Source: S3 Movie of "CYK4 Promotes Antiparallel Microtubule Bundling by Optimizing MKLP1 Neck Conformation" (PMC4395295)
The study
Centralspindlin is a complex of a kinesin-6 (MKLP1; ZEN-4 in C. elegans) and a non-motor subunit (CYK4). The authors use high-speed atomic force microscopy (HS-AFM), FRET and in vitro assays to study how the complex is built and how it interacts with microtubules.

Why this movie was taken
It helps assign the features seen by AFM to parts of the protein. The sample is purified C. elegans ZEN-4 residues 1-601 (Z601), made in bacteria, without CYK-4. It lacks the C-terminal tail and the fluorescent tag of the longer construct filmed before. One molecule lies on mica in buffer (25 mM KCl), with no stain or fixation. Left: height above the mica in orange, brighter is higher. Right: the same images with the authors' domain assignment in pseudocolour: yellow, motor domains; cyan, neck region; magenta, coiled coil and flexible tail. The field is 60 x 60 nm, one frame per 100 ms, clock 0.10 to 30.00 s. Scale bar 20 nm.

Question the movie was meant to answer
Which parts can be seen in this shortened molecule, and how are they arranged and how do they move over time?

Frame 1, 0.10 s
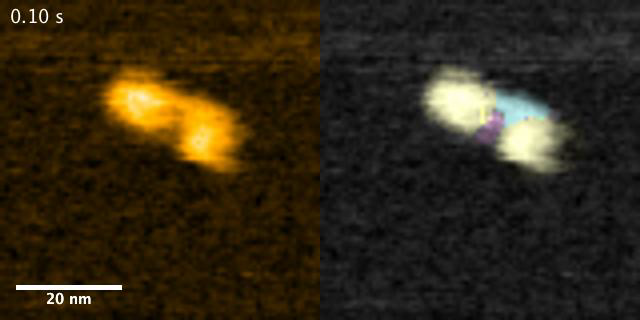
The molecule is a ZEN-4 construct, the kinesin-6 motor half of centralspindlin, and its two motor domains indicate a dimer. In dividing cells, ZEN-4 dimers join CYK-4 dimers to form the complex that bundles antiparallel microtubules in the central spindle and supports cytokinesis. Each ZEN-4 chain has an N-terminal motor domain that binds microtubules and hydrolyses ATP, then a neck that is unusually long for a kinesin and, from other work, holds the CYK-4 binding site. That neck is not simply an extended linker: part of it is reported to fold into a globular domain that keeps the two heads about 13 nm apart (PMC7876049). A coiled coil then pairs the chains. Z601 keeps the motors, the neck and part of the coiled coil, so any globule seen here cannot be the C-terminal tail or the tag. With no CYK-4 or microtubule present, the movie probes how the free neck arranges the motors; movement would reflect thermal motion and mica contact, not stepping.

At this moment the motors lie apart, as two tall globules with centres roughly 13 nm distant, each somewhat enlarged by the tip. The neck spans the gap along one side as a lower but continuous bridge, as a folded neck would. The authors place the coiled coil and flexible tail in a small, faint patch between the motors, opposite the neck; it barely rises above the mica, so that assignment is the least certain from this frame alone.

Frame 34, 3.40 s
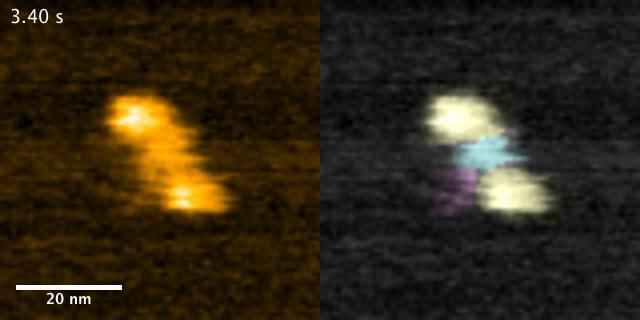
The free ZEN-4 neck lets the motors move but does not let them drift apart for good, so it behaves as a flexible junction rather than a rigid spacer. One motor stays within 2-3 nm of its starting place, probably held by the mica, while its partner swings back and forth around it: nearly level at 0.2-0.5 s, steep at 2.4-2.5 s, level again at 3.2-3.3 s, then down to about 55° within a single frame now. The distance between the motors also reverses rather than growing, touching about 22 nm in a blurred frame at 0.4 s, 9 nm at 2.6-2.7 s and 17 nm now. With no microtubule track, this reversing motion fits thermal fluctuation limited by surface and tip contact; ragged edges suggest movement during the scan.

The neck changes shape as the motors move. At 2.9 s it shows two strands around a low gap, perhaps the two chains separated, but now it is a compact bridge.

The coiled-coil and tail assignment gains support: a low projection repeatedly emerges from the neck, nearly always on the same side and longer than in the first frame, with a faint patch on the other side at 2.6 s. It is not resolved in about a quarter of the frames, probably because it moves too fast or lies against the neck.

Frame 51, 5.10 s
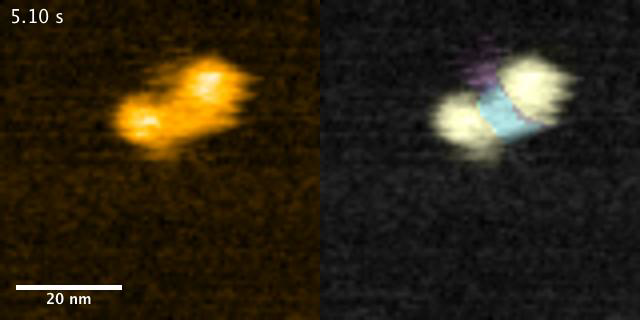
The ZEN-4 neck now proves flexible enough to let one motor swing through more than 100° around its partner. The held motor barely shifts, while the mobile one crosses from one side of it to the other between 3.7 and 4.0 s, stands almost directly over it at 4.5-4.7 s, and has swung partly back by now. The motor centres separate to about 21 nm at 4.3 s, with the neck drawn into a thin strand, close to about 10 nm one frame later, nearly touch at 4.7 s, and return to about 13 nm with a broad neck. The neck therefore probably extends and recoils thermally.

At 4.8 s the mobile motor is only a low, streaked smear, probably because it moved during the scan; the frame does not show unfolding or loss.

The coiled coil and tail are mobile too. They stay on one flank of the neck until 4.8 s, then appear on the opposite flank at 4.9 s and remain there, while the held motor keeps its place. Either this arm flipped across the neck within about 0.1 s, or the rest of the dimer turned over during the blurred frame. A second low bump under the held motor leaves the assignment uncertain.

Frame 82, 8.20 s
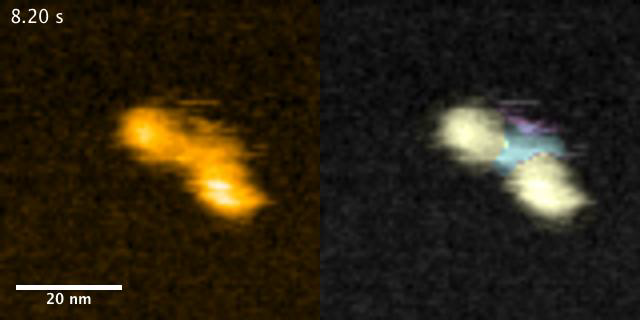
The two ZEN-4 motors and the coiled coil seem to meet at the neck, which works as a flexible junction. The mobile motor reaches out to about 21 nm from its partner at 5.6 s, joined by only a thin strand. Half a second later it has swung about 65° to the other side and closed to about 12 nm. It then wavers on that side, closing to 8-10 nm at 7.3-7.5 s, and the centres stand about 17 nm apart now. The held motor hardly moves, so this still fits tethered thermal motion. At 7.2 s the mobile motor looks split, probably because it jumped during the scan.

The neck is lobed and gapped when extended but compact at 6.7 s, supporting the idea of extension and recoil.

A low, ragged projection keeps rising from the neck, matching the coiled-coil and tail assignment; it is missing only at 7.0-7.1 s. It stays on the flank it reached at 4.9 s while the motor swings past, so the two parts can move separately, and the motor's swing, which came later, does not explain the arm's change of side. Now only faint streaks remain, perhaps from faster motion or folding against the neck.

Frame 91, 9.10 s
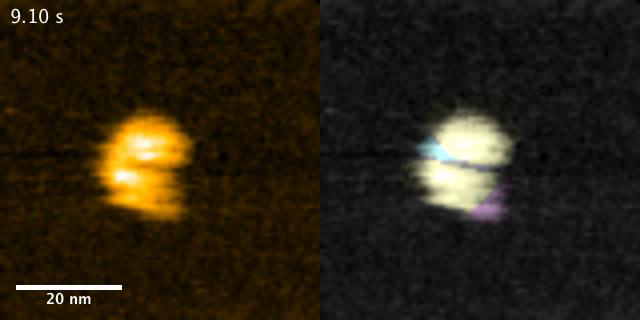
The ZEN-4 dimer closes up after briefly rearranging, showing that its free neck can let the motors nearly touch as well as separate. Their centres fall from about 18 nm to 14-15 nm by 8.5 s, then to roughly 7-9 nm now. The neck barely shows, as a small link on one edge of the pair, so it is probably folded back or hidden beneath the motors.

The coiled coil and tail reappear from 8.3 s as a ragged projection nearly 10 nm long, so the faint streaks at 8.20 s did not mean they were lost. At 8.8 s the authors place a smeared mobile motor on that side and the coiled coil as a thin ridge opposite; by 8.9 s the motor is back. Such a fast exchange would fit thermal swinging, but movement during the scan makes the identities uncertain.

In the last 0.1 s the axis between the motors turns by roughly 90° and the neck link comes to lie on the opposite side, so the "held" motor probably pivoted or shifted too, and which motor is which is no longer certain.

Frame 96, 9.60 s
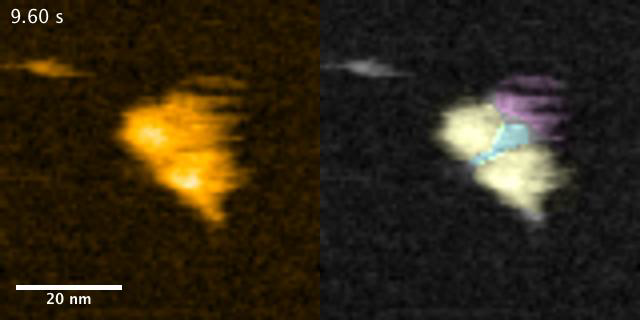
The closed ZEN-4 dimer holds together briefly and then springs open, so the contact between its motors is probably weak and the neck keeps tethering them. From 9.2 to 9.4 s the motors stay merged, their peaks only about 6-10 nm apart, and no neck is resolved, while the pair tilts. Within one frame they separate to about 15 nm at 9.5 s, then draw in to about 12 nm now. The neck reappears between them at once, supporting the idea that it was folded or hidden rather than lost. With no microtubule present, thermal opening remains the simplest explanation.

The coiled coil and tail reappear with the neck, faintly at first and now as a ragged fan reaching about 10 nm beyond it. The streaks suggest they move faster than the scan. At 9.4 s the authors placed them beyond the lower motor; a similar point there now is left unassigned, so that earlier assignment is uncertain. The detached streaks nearby are also unassigned, perhaps a passing molecule.

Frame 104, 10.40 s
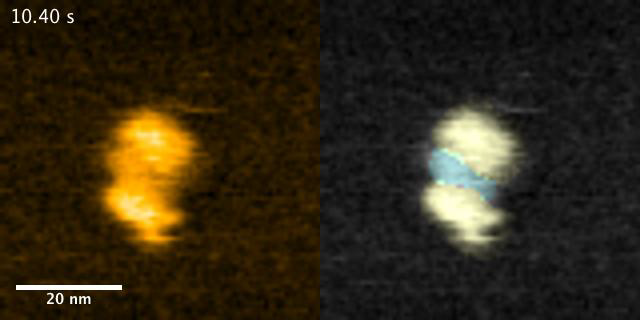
The ZEN-4 dimer reopens and realigns, with its neck again acting as a flexible tether. One motor stays near its place while its partner swings beneath it, turning the axis between them by about 40° by 10.0 s and nearly 60° by now. The motor centres spread from about 11-12 nm to 15 nm by 9.9 s, reach roughly 16-19 nm at 10.3 s, then return to about 13 nm. The neck changes from a block to a thin sliver at 10.3 s and is a broad bridge again now. This still fits thermal extension and recoil, although the partly fixed motor looks swollen at 10.3 s, perhaps because the neck or coiled coil lies against it.

The coiled coil and tail shrink to a ragged spur at 9.7 s and are not assigned from 9.8 s on. They have probably folded against the neck or a motor, or move too fast to trace. A ragged point beyond the swinging motor at 10.1 s is assigned to that motor, but could be coiled coil.

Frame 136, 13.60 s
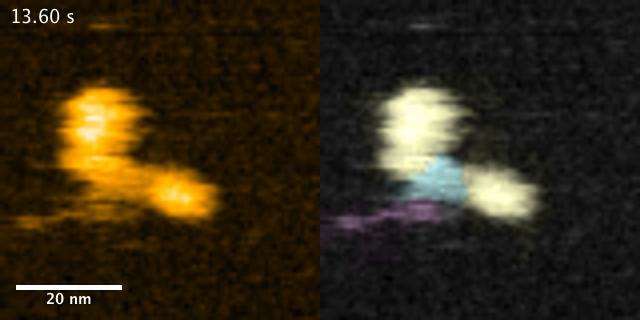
The free ZEN-4 neck carries the dimer through several cycles of closing and opening, ending in about a second of sustained extension. The motors fuse into one compact body with hardly any neck showing at 10.6-10.7 s, then spread to about 17 nm by 10.9 s. By 11.5 s one has swung roughly 90° around its partner; intermediate positions in successive frames make this a rotation rather than an unseen exchange. They draw together again, reaching a body with no neck or coiled coil assigned at 12.3 s, and reopen to about 17 nm in the next frame. They touch 21 nm at 12.6 s and then stay about 16-20 nm apart, joined by a ragged, lower bridge. This still fits thermal extension and recoil. The less mobile motor also shifts by about 8 nm, so its mica contact is not a fixed anchor.

The coiled coil and tail are assigned again from 11.0 s, mostly on the same flank of the neck, supporting the idea that they were only hidden or moving too fast; small patches on the other flank at 13.0 and 13.4 s are exceptions. Now they form a thin strand over 20 nm long, well beyond the earlier 10 nm; its streaked far end may be motion smear or unrelated material.

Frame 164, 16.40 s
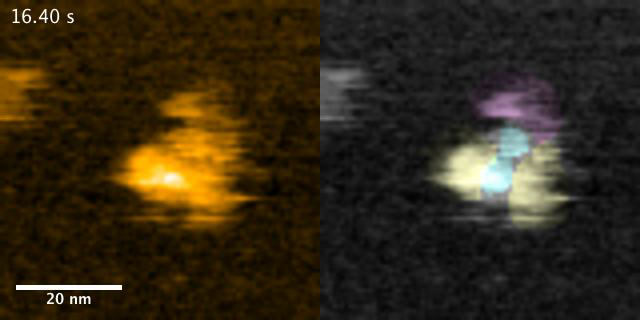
The free ZEN-4 neck takes the dimer from a compact body to its widest opening so far and back. The motors fuse at 13.8-14.0 s, with no neck or coiled coil assigned by the end, then part to about 17 nm at 14.4 s and about 25 nm at 14.6 s. At that point the neck is a broad, low, ragged bridge, as expected for a tether stretched beyond its usual length. The motors recoil to 15-19 nm within 0.1-0.2 s, while the axis between them turns by about 70° between 13.6 and 15.9 s. They are fused again by 15.8-16.2 s and have reopened to about 12-14 nm at 16.3 s, again fitting thermal extension and recoil.

Now the motors again form a cluster, with the neck assigned over its tallest point, so it may lie on a motor. The unassigned neighbour is stretched and displaced by about 7 nm in this frame, however, so the whole field probably moved during the scan and this last cluster may be partly a distortion.

The coiled coil and tail appear as long streaks at 14.6-14.8 s and a short spur until 16.0 s. At 16.3 s they emerge on the other side of the image of the pair, but the motor axis has turned by some 60-90° the same way in between, so the whole molecule could have rotated with this arm on the same flank; a motor exchange while fused cannot be excluded.

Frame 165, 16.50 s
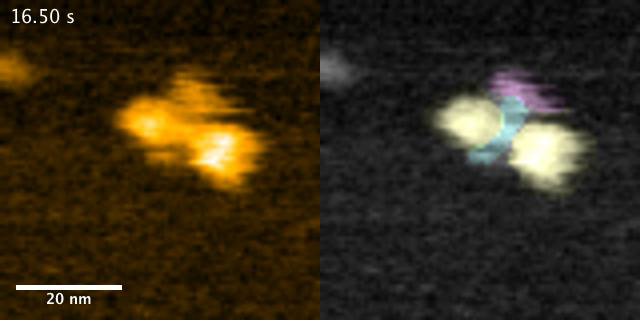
The ZEN-4 dimer is open again, so the clustered look of the last frame was short-lived. The motors are two distinct globules about 13-15 nm apart and the neck returns as a lower bridge between them, much as at 16.3 s. The neck may have lain on a motor at 16.40 s, but a scan distorted by movement of the field explains that single-frame cluster at least as well. One motor now has two high points, perhaps from motion or a neck segment resting on it.

Both motors shift the same way by about 6-9 nm. The unassigned neighbour moves in the same direction, by about 4 nm in this step and 11-12 nm since 16.3 s, matching the dimer's total of about 11 nm. Most of this shift is therefore probably displacement of the whole field, and it says little about how firmly the mica holds the motors.

The coiled coil and tail remain on the same side of the neck, now as a more compact, still streaked fan about 10 nm long, so this mobile arm did not flip during the opening. A faint low lobe under the other motor is assigned to the neck, less certainly.

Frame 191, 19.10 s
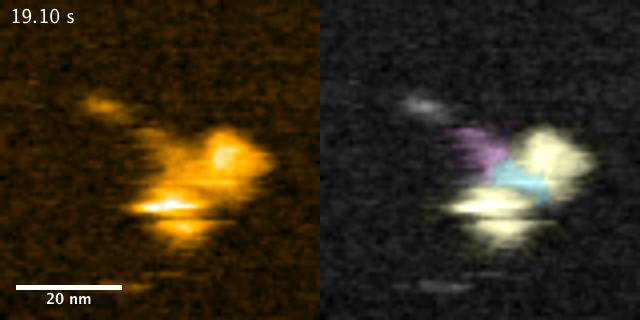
The ZEN-4 dimer folds up, reopens twice, turns while compact and ends in three arms, so its neck probably still works as the flexible junction. The motors draw in from about 13-15 nm to 9-11 nm by 16.9 s, part to about 16 nm at 17.3 s, and cannot be told apart one frame later, when the authors assign nothing. They part again at 17.7-17.9 s, to about 17 nm, then merge at 18.1-18.7 s with peaks only 6-10 nm apart. The neck first lies along one flank, between the motors and the coiled coil, and is then often unassigned, probably hidden. By now the motors are about 14 nm apart again with the neck between them. One motor is split by a scan line, so it probably jumped mid-scan.

The motor axis turns by roughly 95-100° after 17.8 s. The coiled coil and tail turn the same way and stay on the same flank, suggesting rotation of the whole molecule if the motors did not exchange unseen.

The unassigned neighbour stayed where it was until about 17.4 s, which supports a single field displacement near 16.50 s; only later does it move independently of the dimer.

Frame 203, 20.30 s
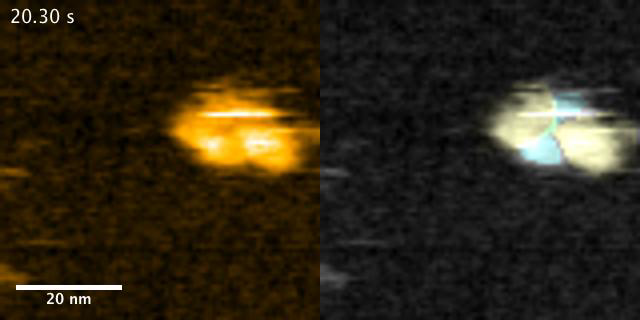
The free neck lets the ZEN-4 dimer extend, turn as a unit and fold back into a compact form, all within about a second. The motor centres spread from about 14-15 nm to roughly 21 nm at 19.5 s, with the neck drawn into a long, ragged bridge. They return to about 14 nm by 19.9 s, merge too closely to assign at 20.1 s, and now sit side by side 9-12 nm apart.

From 19.1 to 19.9 s the motor axis turns by about 60°, apart from a brief step back at 19.2 s. The coiled coil and tail turn with it and stay on the same flank of the neck, supporting whole-molecule rotation rather than one motor swinging. They shorten to a small spur by 19.9 s, spread out as a broad fan on that flank at 20.0 and 20.2 s, and are not clearly assigned now, probably folded in or moving too fast.

The dimer then shifts about 12 nm within 0.4 s, so neither motor seems firmly held by the mica, unless the field moved. The neck is assigned as two patches flanking the motor contact, perhaps separated chains or one neck partly hidden by the motors; motion streaks leave this uncertain.

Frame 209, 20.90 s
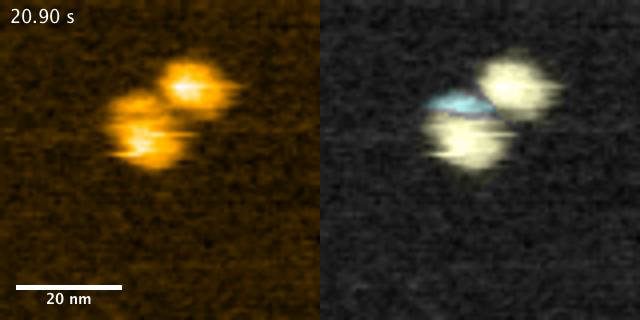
The free ZEN-4 neck opens the compact dimer to one of its widest reaches, second only to 14.6 s, then recoils, consistent with a flexible tether under thermal motion. The motor centres separate from about 10 nm to 15 nm by 20.5 s, jump to at least 22 nm at 20.6 s, where one motor meets the field edge, and return to about 15 nm within 0.1 s. The neck becomes a broad, low, ragged bridge when stretched and compact on recoil. The pair then tilts to about 50° by now, closing to roughly 13-14 nm.

Both motors have shifted more than 10 nm, again suggesting weak mica contact. The neck was a single patch at 20.4 s, which weakens the separated-chains idea. It is now assigned as a cap on one motor, so it has probably folded back.

The coiled coil and tail switch flanks between 20.4 and 20.5 s with little axis change, so this arm probably flips independently. It returns as a sliver on the earlier flank at 20.8 s, suggesting another flip, but is unassigned now; a faint lobe assigned to a motor at 20.7 s could also be this arm.

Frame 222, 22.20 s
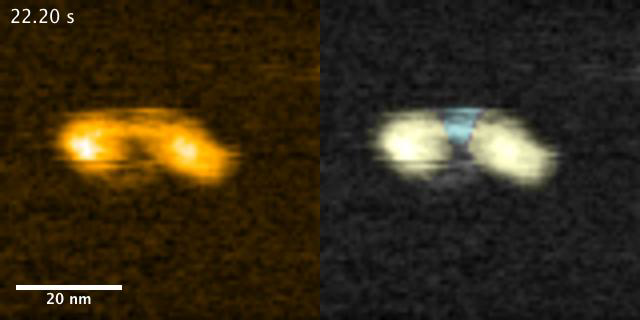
The free ZEN-4 neck takes the dimer through another compact state and then opens it into an arch, again fitting a thermally moving tether. The motor centres close from about 13-14 nm to 10 nm by 21.1 s and stay within 10-12 nm until 21.8 s. They then separate to roughly 14 nm at 22.0 s and 19 nm now, so opening is faster than the compact phase is long. The motor axis also turns by about 75° after 21.1 s, though a motor exchange while compact cannot be excluded.

The neck is a thin strip between touching motors, a block at 21.5 s, and now a lower, curved bridge over a gap. The arch extends beyond the small assigned segment, so parts assigned to the motors may include neck.

The coiled coil and tail appear as a sliver at 21.1 s and a streaked fan at 21.8 s, when they and the neck lie on the other flank; the neck is back by now. A faint, unassigned patch opposite the arch resembles the tail patch at 0.10 s, so it may be this arm.

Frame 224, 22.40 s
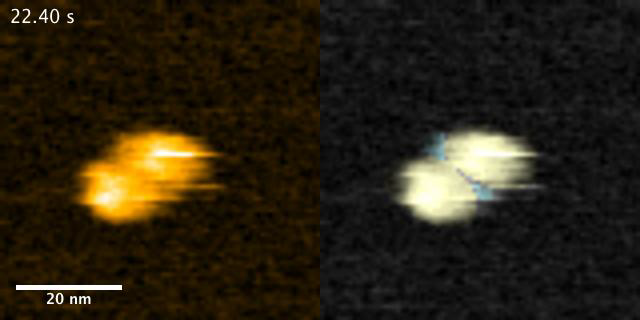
The ZEN-4 dimer recoils from its arch into a compact pair within 0.2 s, so opening and closing can both be fast and the extended neck probably does not hold the motors rigidly apart. Their centres fall from about 19 nm to 14 nm at 22.3 s, mainly because one motor moves in while its partner stays almost still, then to 11-12 nm now. In the second step both motors shift and their axis turns by about 40°. This again fits thermal motion of a flexible tether on weakly binding mica.

The neck thickens into a broad bridge as the motors approach, then is assigned only as two small patches flanking their contact. That repeats the arrangement at 20.30 s, so separated chains remain possible, although motors covering a single neck would look similar.

The coiled coil and tail appear at 22.3 s as a ragged fan roughly 12 nm long, opposite the neck. This supports identifying the faint patch at 22.20 s as this arm. It is not clearly assigned now; streaks beside one neck patch could be the arm moving.

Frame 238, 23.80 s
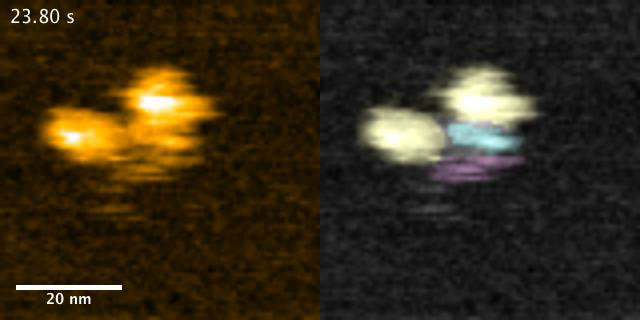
The ZEN-4 dimer flickers between closed and open, springs wide, recoils and reopens into three arms, so its free neck still acts as a flexible tether under thermal motion. The motors are about 9 nm apart at 22.6 s, part to about 15 nm at 22.7 s, and close to 8 nm by 22.9 s. They stretch to roughly 21-22 nm at 23.1 s, recoil to about 17 nm at 23.2 s, and reach 20 nm again at 23.3 s. They close to about 7-10 nm at 23.5-23.6 s, with their axis turned by some 60°, by rotation or an unseen exchange, and now stand about 16-17 nm apart.

When most stretched, the neck shows two thin strands around a low gap, better support for separated chains than the flanking patches at 22.40 s; it then thickens into one block. A two-pronged lobe, unassigned at 22.9 s, lies where the neck was at 22.6 s and may be neck.

The coiled coil and tail form a tongue about 17 nm long at 23.3 s and a streaked fan beyond the neck now. A detached sliver on the same flank at 23.6 s, left unassigned, may be this arm or a neighbour.

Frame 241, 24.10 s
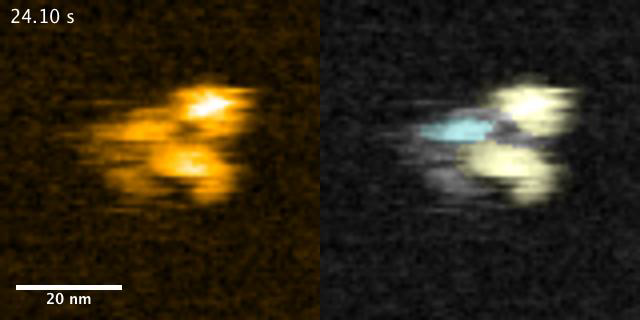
The free ZEN-4 neck lets one motor swing round its partner and then draw in close, again fitting thermal motion of a flexible tether. The mobile motor turns the axis between the motors by about 65° in 0.2 s, while the centres stay roughly 15-17 nm apart. Its partner shifts only a few nanometres at first, so this is a pivot more than whole-molecule rotation. The pair then closes to about 12 nm within 0.1 s.

The neck narrows from a slanting strip to a thin, low band between the motors, then moves out to one flank as a streaked lobe, leaving a cleft between them. A second low lobe below it is unassigned; it could be the other neck chain or the coiled coil, so it does not settle the separated-chains idea.

The coiled coil and tail appear on the opposite flank at 23.9 s as the motor swings into the sector they had occupied, suggesting an independent flip. They are unassigned afterward, probably folded in or moving too fast.

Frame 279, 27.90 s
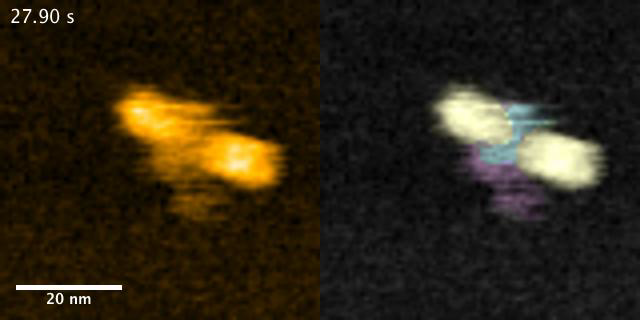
The free ZEN-4 neck reopens the dimer from its close pair, folds it once more, and then holds it in a steadier open form. The motors part from about 11-12 nm to 19-20 nm by 24.6-24.7 s, but merge at 24.9-25.0 s, when no neck is assigned, and reopen to about 17 nm by 25.4 s. From 26.2 s they mostly stay 12-18 nm apart, and one motor keeps within about 2 nm of its place. Between 25.4 and 26.6 s its partner swings by about 45°, most of it in one frame at 26.2 s, then wavers, with a larger swing and return around 27.0 s. This again fits tethered thermal motion, perhaps slowed by firmer mica contact of the steadier motor.

The neck is a broad bridge at first. At 26.6 s a second, unassigned strand beside the assigned neck encloses a gap, which supports separated chains, although the adjacent motor is split into two peaks, probably by motion or an overlying neck segment. The neck is a compact strip at 27.3 s and slants between the motors now.

The coiled coil and tail come and go as a tongue, spur or streaked arm, about 13 nm long now. They persist while the motors are merged at 24.9-25.0 s, and keep the same flank except for a streaked patch opposite at 27.0 s.

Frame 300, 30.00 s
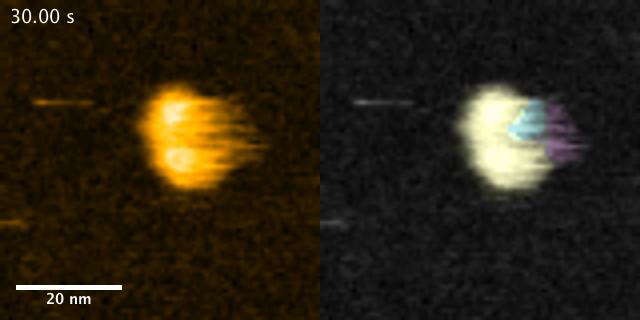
The free ZEN-4 neck lets the dimer close, reopen, pivot and fold up again, so the firmer mica contact I suggested at 27.90 s did not keep the motors apart. They merge at 28.1 s with no neck assigned, reopen to about 14 nm by 28.3 s, and draw in to about 11-12 nm by 28.6 s with the neck a thin strip between them. One motor then swings roughly 65° around its nearly stationary partner between 28.7 and 28.8 s, reopening to about 14 nm. The neck curves round the stationary motor and thickens. The motors merge at 29.1-29.2 s, spring to about 15 nm at 29.3 s, close, part once more at 29.8 s, and their peaks now stand about 8-9 nm apart. Such repeated opening and closing still fits tethered thermal motion.

The coiled coil and tail lag the first swing, then turn the same way and end beyond the neck on the same flank, unless the motors exchanged while merged. A tall patch opposite, assigned to them at 29.4 s, is an exception and could be a motor caught moving.

Across the movie, no third tall globule persists. This supports assigning the two globules to motors, joined through a deformable neck to a low, mobile coiled-coil arm that is often poorly resolved.

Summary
ZEN-4 pairs two motor domains through a long neck and a coiled coil; in cells, CYK-4 binds this neck to build centralspindlin. Here, without CYK-4 or microtubules, the free neck behaves as a deformable junction with a preferred length. The motor centres average about 13 nm apart (SD about 4 nm), matching the reported spacing set by a partly globular neck (PMC7876049). One motor can swing more than 100° around its partner (3.5-4.7 s). The pair repeatedly stretches beyond 20 nm (4.3, 12.6, 20.6, 23.1 s), to 25 nm at 14.6 s, and closes until the motors merge (9.3, 12.3, 14.0, 16.1, 25.0, 29.2 s). Opening can take a single 0.1 s frame (9.5, 12.4, 29.3 s). The dimer also turns and shifts (19.1-20.3 s), so the mica probably holds it only loosely, although the shift at 16.4-16.5 s was mostly the whole field. The neck bridges the separated motors, lower than the motors but much taller than the arm, and is thin, split into patches or hidden when they touch. The coiled coil and tail come and go as a low, streaked arm, traceable in about two thirds of frames. The reversing motion, with no lasting direction, fits thermal fluctuation limited by surface and tip contact, not stepping.

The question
The movie answers it partly. Two tall globules, assigned as motors, are visible in most frames, joined by a lower neck from which a faint coiled-coil and tail arm emerges; 9.60 and 16.50 s show this three-armed layout best. No third tall globule persists, as expected without the C-terminal tail and tag; in the authors' S2 movie of the longer, tagged construct an extra globule does appear beyond the coiled coil. The motors swing, separate and close (22.40, 30.00 s), the neck extends and recoils, and the arm moves fast enough to streak or vanish. Domain boundaries remain uncertain in compact or smeared frames, where the motors may exchange unseen. The pseudocolour is interpretation, not a label, and this is one molecule.

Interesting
1. Compact pairs sometimes last several frames (9.1-9.4, 15.7-16.2, 21.1-21.8 s), then open quickly. The motors or folded neck may make weak contacts. Confidence is low to moderate, since mica or tip forces could contribute. Dwell times at different salt, tip force and nucleotide states, plus FRET between motors in solution, would test this.

2. CYK-4 probably tightens this mobile junction. Measured the same way, the motors in the authors' S5 movie, one Z601 dimer with a CYK-4 fragment (C120), are about 10 nm apart with an SD under 2 nm, against 13 and 4 nm here, in line with the report that CYK-4 makes the motor arrangement less flexible (PMC7876049). Confidence is moderate with one molecule each; many molecules and FRET would test it. The stretched free neck sometimes shows two strands around a gap (2.9, 23.1, 26.6 s), perhaps separated chains, which crosslinking should abolish.

3. The coiled-coil arm sometimes turns with the motors (19.1-19.9 s) but sometimes appears to switch flanks alone (4.8-4.9, 20.4-20.5 s), suggesting a flexible joint with the neck. Confidence is low, given scan blur. A small tag at the arm's end and faster imaging could track it.

